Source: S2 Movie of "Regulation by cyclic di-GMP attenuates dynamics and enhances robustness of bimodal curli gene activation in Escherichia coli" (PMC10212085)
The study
The authors follow expression of the curli (extracellular matrix fibre) operon csgBAC in single E. coli cells and populations, and test the role of enzymes that make or break down the second messenger c-di-GMP.

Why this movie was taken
It compares wild type with strains lacking one phosphodiesterase (a c-di-GMP-degrading enzyme). Three panels, labelled left to right: WT, pdeH knockout, pdeR knockout. Cells sit in a mother machine, a microfluidic chip with narrow parallel traps opening onto a supply channel; the traps run horizontally here. Green is stable GFP from a chromosomal transcriptional reporter downstream of csgA. Cells from overnight culture were grown at 30°C in fresh tryptone broth for 4 h, then switched to conditioned (previously used) broth. The printed clock runs from -3 to 21 hours; zero is probably the medium switch, as in the paper's figures. The file has 9 frames, so probably about 3 h apart. The traps are about 1 µm wide; no scale bar is visible.

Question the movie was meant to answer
How does curli reporter fluorescence in individual cells behave over time around the medium change, and does it differ between the three strains?

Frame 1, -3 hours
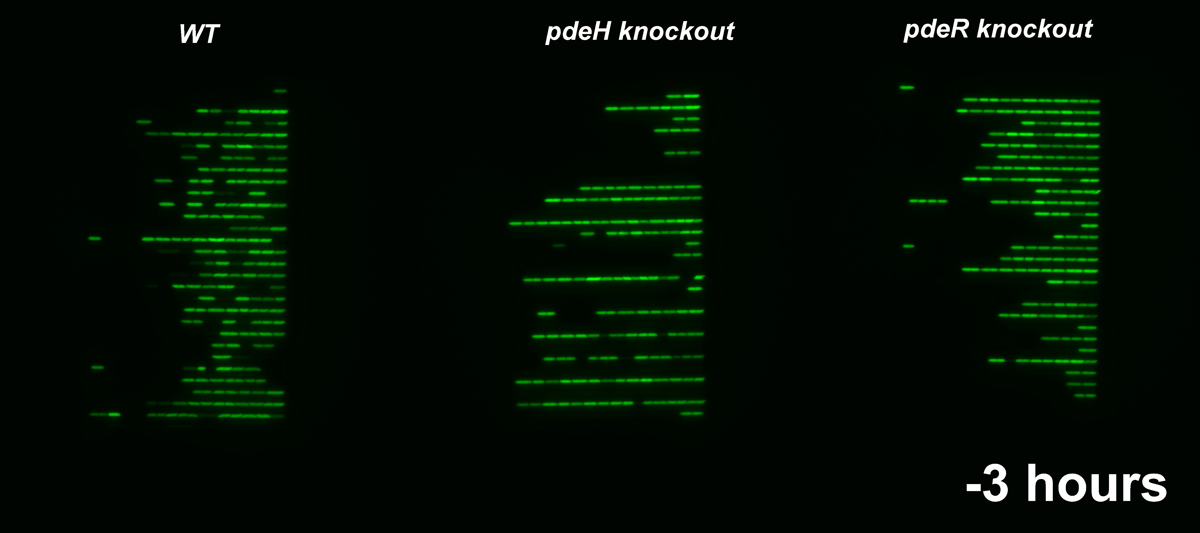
Each trap holds a file of E. coli that came out of overnight culture with the csgBAC reporter already made, so most visible cells are bright before the medium switch. The aligned ends of the files are probably the closed ends of the traps, with the supply channel beyond the other ends. In other work, as growth slows, the stress sigma factor RpoS and the regulator MlrA switch on csgD, and CsgD then activates csgBAC, which encodes the curli subunits. c-di-GMP favours this step: PdeH lowers the general pool, while PdeR, when not occupied degrading c-di-GMP, restrains the cyclase DgcM and MlrA. Losing either enzyme should therefore ease activation.

Because GFP is stable, present brightness records past transcription and should fade mainly by dilution as cells grow in fresh broth. Conditioned broth will then test which cells reactivate the operon.

Wild-type files mix bright cells, dim cells and dark gaps, consistent with curli being on in only some cells, though fluorescence alone cannot separate an off cell from empty space. Both knockouts have more continuous bright files, yet neighbouring pdeR cells still differ severalfold in brightness, so activation there is not uniform. One frame cannot show whether any cell is growing or transcribing now.

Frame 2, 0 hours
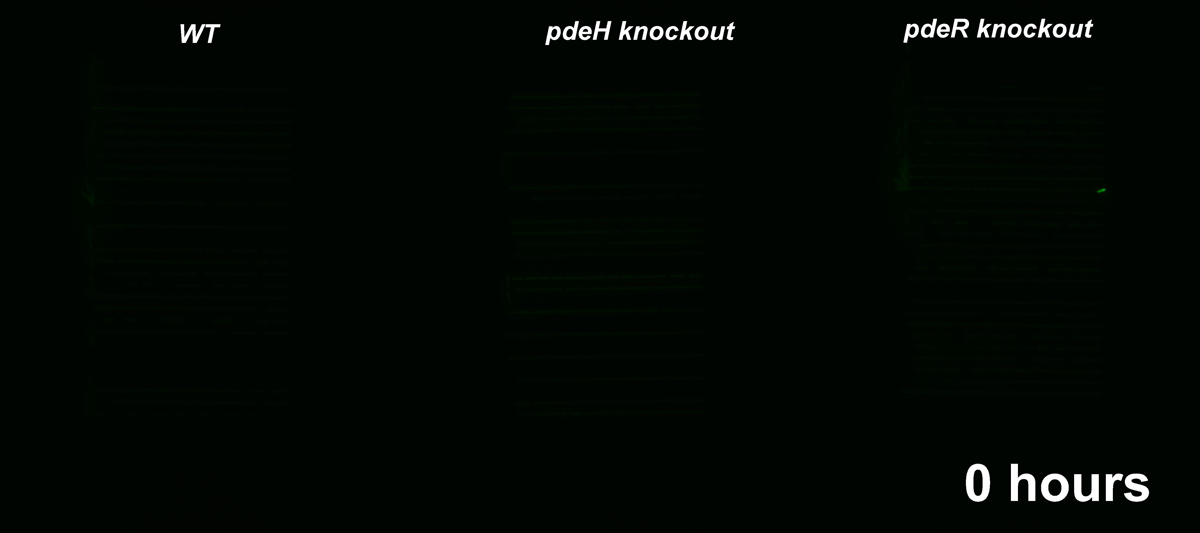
Cells of all three strains have resumed growth in fresh broth and diluted their inherited GFP almost to background. Faint files now run nearly the whole length of many traps that held short files before. Dim rods at the trap mouths, many in WT and pdeR and a few in pdeH, are probably progeny spilling into the supply channel, which supports the earlier guess about trap orientation. Typical cell signal has fallen roughly 20- to 30-fold, an approximate figure because it is now close to the display floor. If csgBAC was off, that needs four to five doublings: one about every 40 min over the 3 h on the clock, or every 50 min over the 4 h of fresh broth.

One tilted pdeR cell at a closed end was there before and is still bright. It has probably not divided, and its brightness argues against bleaching or general GFP breakdown as the cause of the fading.

Losing PdeH or PdeR therefore does not keep curli strongly on during rapid growth, probably because RpoS and CsgD are scarce then. Weak residual transcription cannot be excluded. All three strains meet conditioned broth from a similarly dim state.

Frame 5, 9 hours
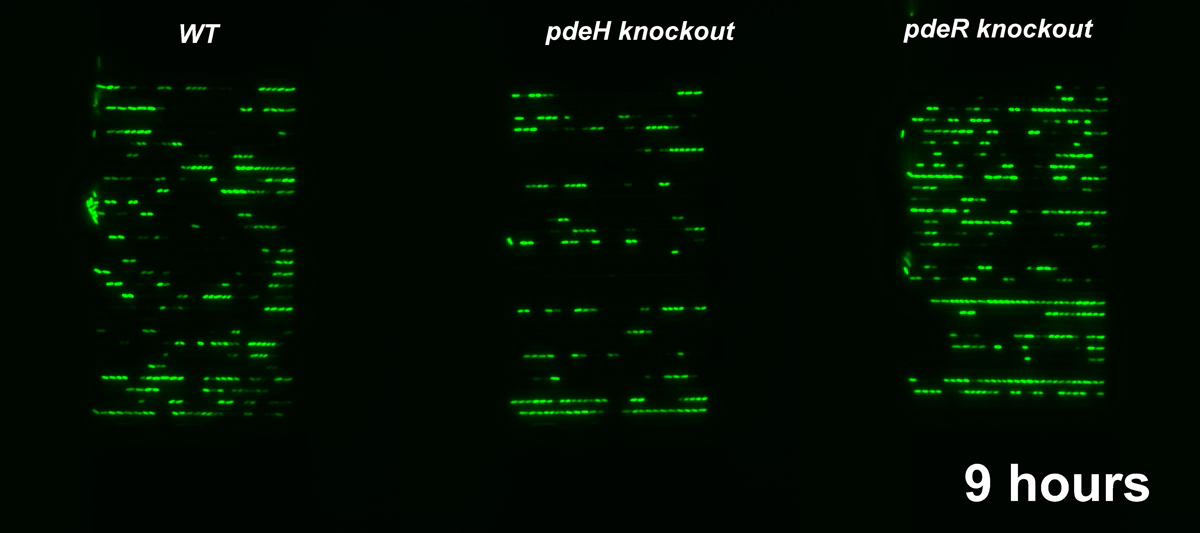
A subset of cells in all three strains has switched the csgBAC operon on again in conditioned broth, after a delay of more than 3 h. At 3 h nearly all cells were even dimmer than at 0 h, so growth was still diluting GFP; one WT cell near a closed end had brightened, and its trap now holds one of the longest bright runs, probably its descendants. By 6 h scattered cells were on, with pdeR ahead: bright cells filled about 16% of the length of its occupied traps, against about 6% in WT and pdeH. Those shares are now about 36%, 26% and 23%. Without PdeR restraining DgcM and MlrA, less c-di-GMP should be needed, which could explain the lead, though each strain has one panel. Cells have shortened by about a third since 0 h, as expected when growth slows and RpoS rises.

The response is strongly split: bright cells alternate with dark stretches, several of which faintly show files of off cells. Bright cells often sit in pairs or longer runs, so sisters probably inherit a shared activation state. On cells occur from closed end to mouth, which argues against a simple nutrient gradient.

Neither knockout abolishes the split, although one or two files in each are on almost throughout. pdeH has fewer occupied traps, so raw counts would mislead. The tilted pdeR cell was still bright at 3 h but gone from its place by 6 h.

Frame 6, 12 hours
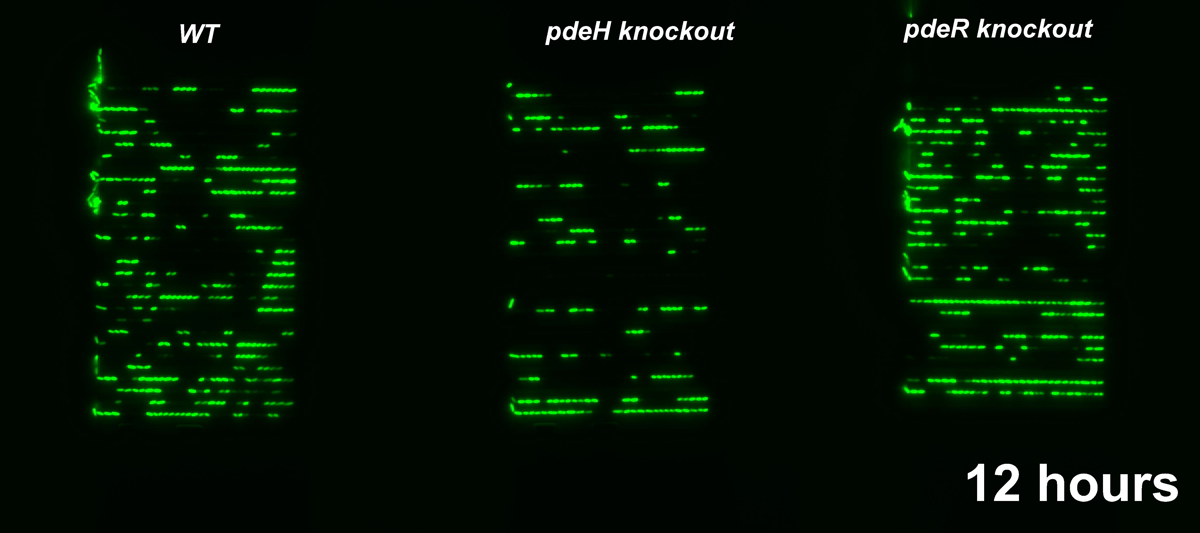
Cells that switched on the csgBAC operon mostly stay on, and more cells are joining them, so activation remains gradual and split in all three strains. WT gains most: bright cells now fill about 35% of its occupied trap length, up from 26%, against about 3 points more in each knockout. Dim WT cells beside bright runs have brightened, and pairs have appeared in stretches that were dark at 9 h. Those cells probably crossed the CsgD activation threshold later than the others. No bright group in the traps clearly turns off, although stable GFP would hide a recent shutdown.

Growth has become very slow but has not stopped. Many WT bright groups have shifted a cell length or two toward the mouths, roughly 10–20% farther from the closed ends over 3 h, against about 6–7% in both knockouts. Groups with only dark space behind them also move, so growing off cells, faint or unseen, probably push them. This strengthens the idea that the gaps are occupied. With so little dilution, GFP accumulates easily.

Bright cells also collect at the mouths in WT and pdeR. Curli could help them stick there, but slow outflow would suffice. Neither knockout has made activation uniform.

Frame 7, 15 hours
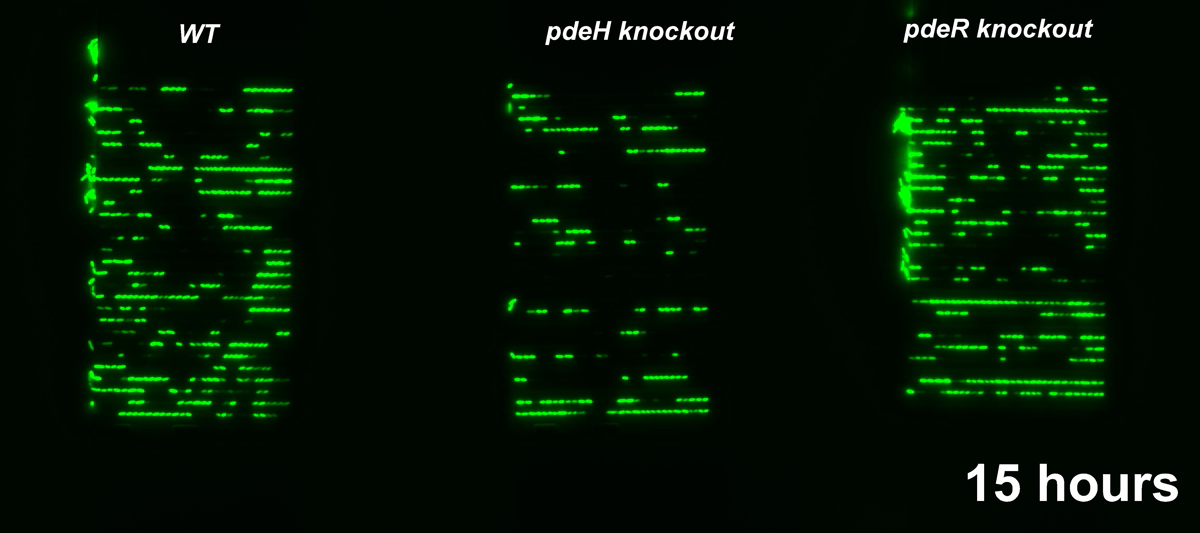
The csgBAC response is now mainly being maintained, while a few lineages still change state. Most bright runs survive as recognisable lineages. In WT, several dim cells have brightened, faint cells have emerged in a formerly dark stretch, and one broken file has nearly joined into a continuous run. Late activation is not confined to WT: a barely visible pdeR group near a trap mouth has become a bright run.

The first fading also appears. In a few WT and pdeR traps, the cells nearest the closed end have lost about 20–50% of their signal without leaving, while many others stay bright or brighten. csgBAC transcription there has probably dropped, letting slow growth dilute the GFP, though bleaching or GFP loss could contribute. Elsewhere, persistent CsgD activity could sustain the on state, but stable GFP would also preserve it.

WT cells still grow slowly: many groups have moved roughly 5–13% outward from the closed ends, carrying some bright cells near the mouths out of their traps. A bright group lost there is therefore not evidence of shutdown. Most pdeH and pdeR groups have moved only a few percent, suggesting slower growth, though local chip conditions could differ.

Bright cells thicken the clusters at pdeR mouths, probably by outflow and sticking. Dark stretches persist in both knockouts, so easier c-di-GMP signalling still leaves the population split.

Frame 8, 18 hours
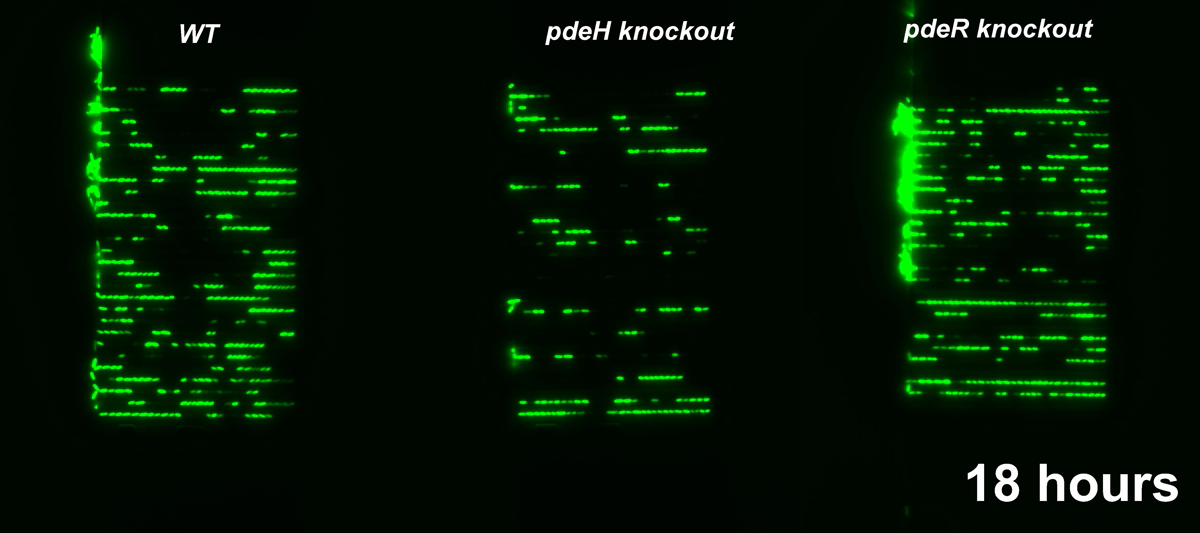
Within the traps, most of the csgBAC pattern now holds, but some WT cells are losing their signal while curli-on cells accumulate at the trap mouths. Six of 14 bright WT groups at closed ends have dimmed by more than a fifth since 15 h, beside neighbours that stay bright; few pdeR and no pdeH groups do so. Reduced transcription with slow dilution is the likely reason. Position at the closed end could mean local starvation or older lineages, which is a guess. Late activation is rare but not over: one faint pdeR cell beside a bright pair and two or three isolated pdeH cells have brightened. WT growth is uneven, with some groups barely moving and others shifting up to about 15% outward, and a few more. Most groups in both knockouts move only a few percent.

At the pdeR mouths, separate bright rods have become a dense, nearly continuous mass, while WT clusters thicken and pdeH adds little. Because pdeR traps now release so few cells, outflow alone seems insufficient. Growth in place, capture of drifting cells or further GFP production probably contributes. Curli adhesion is plausible, but the reporter shows transcription rather than fibres, and glare prevents cell counting. Two bright pdeR groups near the mouths gave way to dim cells, probably by exit, though fading cannot be excluded.

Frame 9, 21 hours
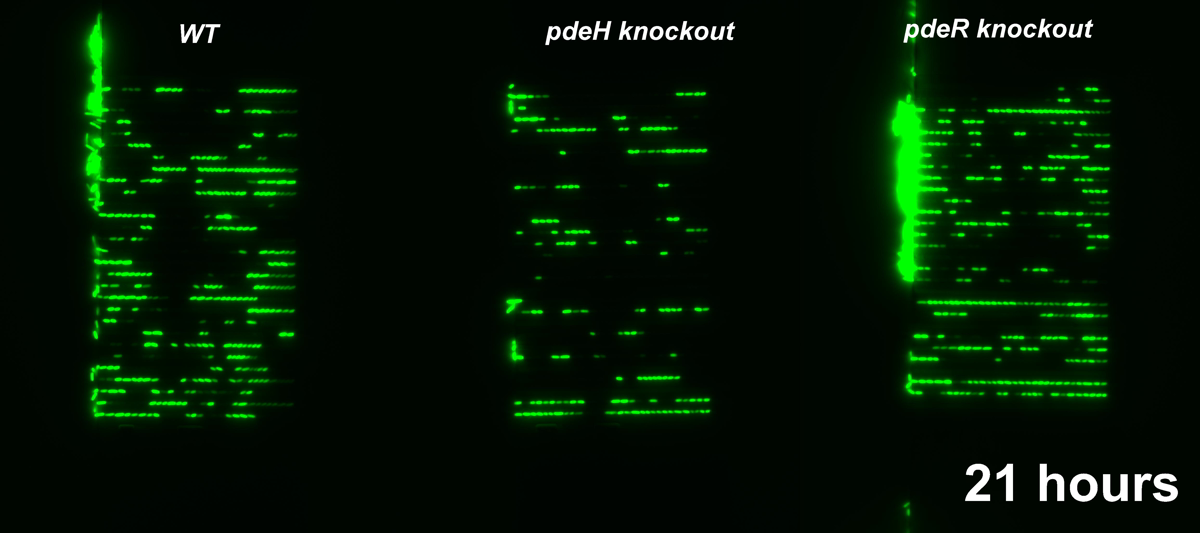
Most curli-on and curli-off states persist inside the traps, but single cells still change in both directions. Fading is now plain in WT: in several traps the cells nearest the closed end are only faintly bright while the next cells outward stay strongly on. In the clearest cases signal has fallen three- to fourfold since 12 h although these runs lengthened less than twofold, so dilution alone falls short unless the display is nonlinear. csgBAC transcription has probably dropped or stopped there, with some bleaching or GFP loss; other closed-end groups stay bright, so bleaching alone does not explain it. Modelling of this switch predicts fast activation and slow return to off [PMC4511525]. Meanwhile two or three isolated pdeH cells in dark stretches have brightened.

WT growth has slowed and stays uneven: many groups stay put while a few have been pushed two or three cell lengths outward, shortening some bright runs at the mouths by exit rather than shutdown. pdeH groups creep outward slightly, and pdeR groups barely move.

The pdeR mass at the mouths nevertheless thickens and closes its gaps, with bright rods along the channel wall beyond the traps, and WT now builds a dense column there too. With almost no outflow from pdeR traps, this favours growth in the channel or capture of drifting cells, though GFP build-up and glare could exaggerate it. Curli probably helps adhesion, but fibres are not shown.

Overall, losing either phosphodiesterase leaves activation split between cells.

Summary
CsgD switches on the curli operon csgBAC when growth slows, and c-di-GMP, which PdeH and PdeR limit, favours this step (known from other work). Stable GFP records past csgBAC transcription and fades mainly as growing cells dilute it. At -3 h, many cells of all three strains carried bright GFP from overnight culture. By 0 h, growth in fresh broth had diluted it roughly 20- to 30-fold, so the operon was probably low or off. Nearly all cells were dimmer still at 3 h. By 6 h in conditioned broth a scattered subset had made new GFP, most in pdeR, and by 9 h this subset was prominent in every strain, with files of off cells between. More cells joined by 12 h, mainly WT, and single late cells up to 21 h, lately pdeH. Most on and off states then held, but from 15 h several WT groups, and fewer pdeR groups, faded at the closed ends while neighbours stayed bright. WT groups moved outward slowly and unevenly, pushed by growth, while most knockout groups barely moved after 15 h. Bright cells gathered at the trap mouths in pdeR, most densely, and in WT.

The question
Partly answered. In all three strains the reporter fades during growth (-3 to 3 h), returns in a subset of cells (from 6 h), spreads (mainly 6 to 12 h) and mostly persists to 21 h, with fading in some WT and pdeR cells. Losing PdeH or PdeR neither keeps curli strongly on during growth nor makes reactivation uniform. pdeR reactivates earlier here: at 6 h bright cells fill about 16% of its occupied trap length, against about 6% in WT and pdeH. The shares later converge for pdeR and WT (about 39% each at 15 h, pdeH 26%), so no higher final fraction is shown. One panel per strain limits this. The WT panel is the same recording as in the paper's S1 movie, and the separate WT in S3 lights up later and less, though display scaling may differ. In S1, cells lacking the cyclase DgcE or DgcM activate far less, so c-di-GMP production matters. Stable GFP hides recent shutdown.

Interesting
1. Curli-on cells sit in runs, and a few files are on almost throughout (9 to 21 h). Relatives probably inherit an activation state or a CsgD level near threshold. Clustering is clear; the cause is not. Test: lineage tracking with a constitutive marker and a CsgD reporter, comparing sisters with unrelated neighbours.

2. WT cells nearest the closed ends fade from 15 h, in clear cases three- to fourfold, while bright cells beside them persist. This suggests slow return to off in starved or older lineages, a guess; bleaching or GFP loss may add to it. High confidence in fading, moderate in shutdown. Test: an unstable GFP reporter, a constitutive fluorophore as bleaching control, and tracking by pole age.

3. The pdeR mass at the mouths thickens from 12 to 21 h despite little outflow from its traps after 15 h; WT forms a similar but less dense one. This suggests growth in the channel or capture of drifting cells, perhaps through curli or cellulose. Moderate confidence in accumulation, low in mechanism; glare exaggerates it. Test: csgA and bcsA deletions, a curli dye, and differently labelled strains sharing one channel.

